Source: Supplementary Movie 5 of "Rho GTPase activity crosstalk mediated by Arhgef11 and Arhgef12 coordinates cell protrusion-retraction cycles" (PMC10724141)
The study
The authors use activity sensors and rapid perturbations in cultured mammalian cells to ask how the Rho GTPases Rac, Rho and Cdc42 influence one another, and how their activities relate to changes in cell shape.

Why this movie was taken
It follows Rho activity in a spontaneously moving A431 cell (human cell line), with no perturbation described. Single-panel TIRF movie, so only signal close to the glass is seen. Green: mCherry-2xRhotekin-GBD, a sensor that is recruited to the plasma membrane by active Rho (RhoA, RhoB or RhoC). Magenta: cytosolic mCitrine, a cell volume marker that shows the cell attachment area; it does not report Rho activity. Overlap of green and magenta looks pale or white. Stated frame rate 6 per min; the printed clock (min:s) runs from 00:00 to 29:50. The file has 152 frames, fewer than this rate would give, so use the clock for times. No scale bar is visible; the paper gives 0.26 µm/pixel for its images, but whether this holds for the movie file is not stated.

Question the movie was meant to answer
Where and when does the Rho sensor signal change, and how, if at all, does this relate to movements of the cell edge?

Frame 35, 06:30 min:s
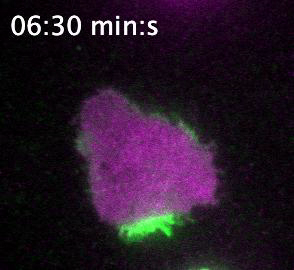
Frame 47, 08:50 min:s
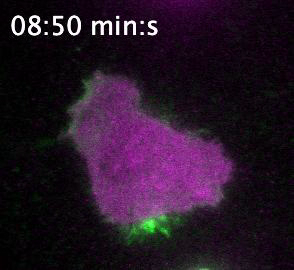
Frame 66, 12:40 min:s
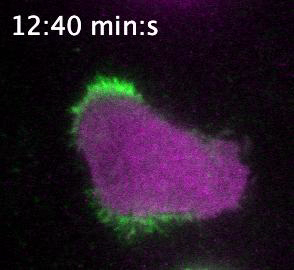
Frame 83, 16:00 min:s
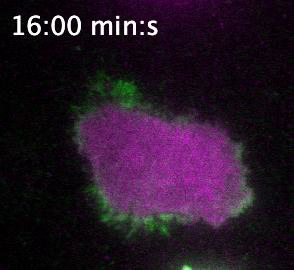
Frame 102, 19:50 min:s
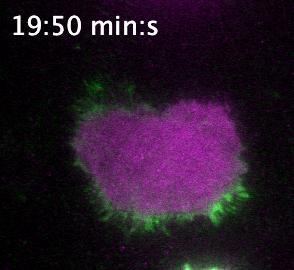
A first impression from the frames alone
Each large protrusion later becomes a Rho-rich contracting margin. The far-end protrusion grows from about 04:00 and becomes Rho-rich from about 08:40. The projection's corner follows from about 16:00. The shoulder advances from 16:00 and its lobes turn Rho-rich from about 22:50 to 25:30. The repeat suggests that protrusion, or the tension or new adhesion it creates, triggers delayed Rho activation. Rac-to-Rho coupling is plausible, but no Rac sensor is present here.

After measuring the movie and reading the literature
Protrusions stall, light up with Rho, retract
In one moving cell, the large bulges push out with little Rho signal, gain Rho at about the time they stop and mostly pull back; the source paper already reports and plots this, from the same cell.

Cause cannot be tested in this movie, and there is only one cell. What can be tested is the order of events, and it holds for large protrusions.

The first reader saw that each large bulge later becomes a Rho-rich, contracting margin. Searching every edge direction gives eight groups of outward excursions. All five that reach at least 10 um gain Rho, 2.5- to 5.8-fold, and four of the five then retract by 2 um or more. The fifth, the middle of the right-hand projection, hardly retracts. The three small excursions gain little Rho. So "each large protrusion becomes Rho-rich" stands in this cell, "and contracts" holds for four of five. One zone, the early rear, is Rho-rich without any protrusion seen beforehand.

The far end is the clearest case. It extends from 03:50 to 09:10 with low Rho; the signal starts up at 08:50, peaks at 12:40, and the edge withdraws fastest at 14:10. Across the outline, Rho is low where the edge advances and high where it withdraws (r = -0.43 at zero lag, outside rotated maps). The cytosolic marker does not do this, and both Rac movies give the opposite sign. The Arhgef12 movie shows no clear zero-lag relation, unlike the paper's average. Bleaching, repeated frames and saturation are excluded.

Strong Rho rises begin near the moment the edge stalls (-0.2 min, sd 0.5) and at a much more variable time after protrusion begins (sd 4.4 min). This weakens when weak rises are included or the edge threshold is lowered, and two of six hand-placed sectors start 80 to 160 s early. It is a description of one cell, and Rho rising around the turning point is published for endothelial cells.

That Rac triggers the rise is inferred. The source paper supports it by perturbation: light-activated Rac1 raises Rho and recruits Arhgef11 and Arhgef12, depleting them weakens the response and slows the cycles. Tension and adhesion remain untested; published tension coupling acts on the opposite side of the cell.

The finding is in the source paper. Figure 4e shows the far-end protrusion as a kymograph, and Supplementary Figure 4 shows the same cell's whole-edge Rho and velocity maps. The 21-cell averages agree. The reader recovered the paper's main result; nothing is left as new except an untested idea about stalling.

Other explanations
1. Membrane tension triggers Rho. For: tension, mTORC2 and Rho are linked in other cells (PMC13279283). Against: there Rho rises at the opposite side of the cell, here at the same edge; the rear turns Rho-rich at 00:50, before the far end protrudes at 03:50. Tension not measured. About 0.1 as the main cause.
2. Adhesion growth or a stalled edge triggers Rho. For: strong onsets coincide with stalling. Against: no adhesion marker; weak sectors start 80-160 s before stalling. About 0.25, compatible with Rac coupling.
3. An excitable Rho system alternates with protrusion and rises when it fades. For: Rho starts to rise before retraction in endothelial cells (PMC11378911). Against: light-activated Rac raises Rho in the paper. About 0.3 as a contributor.
4. Optical artefact (thickness, bleaching, retraction fibres). For: green fibres stay outside the magenta edge after retraction. Against: the rise is inside the magenta edge at about stalling, and magenta in the same band does not follow it. Below 0.05 for the onset. No membrane marker is in this movie, so membrane folding is not excluded here.
5. Geometric necessity: what advances must stop. Explains later retraction; does not explain a Rho rise at the same place (71% against 32% in rotated maps, highest rotation 62%).

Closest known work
Nearest: PMC10724141 (source, opened): same cell, same sequence, same Rac-to-Rho idea with perturbations. Nothing in the finding is left as new.
PMC11378911 (opened, passages): endothelial cells; Rho absent in protrusions, begins rising before retraction onset, peaks about 2 min after it. Already covers timing to the turning point; differs in cells and sensors and proposes excitability.
PMC8942371 (opened, passages): HT1080, FRET sensors; high RhoA-GTP precedes retraction.
PMC13279283 (opened, passages): Rac protrusions raise tension and activate Rho at the opposite side through mTORC2; different place.
PMC4766498 and PMC7710677: abstract openings only, not opened.

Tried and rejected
Rejected: bleaching, duplicated frames, saturation; thickness or focus, by the magenta control and ratio; edge threshold choice for the sign of the relation. Narrowed: my first wording, 'onset within 20 s in all four sectors', left out two weaker sectors; it is 4 of 6, and it depends on the onset threshold. 'Each protrusion' narrowed to excursions of at least 10 um. Apparent drift of up to 3 px late in the movie, from a near-empty region, is below the 10-15 um excursions. Not run: any causal test; repeat in a second Rho cell.

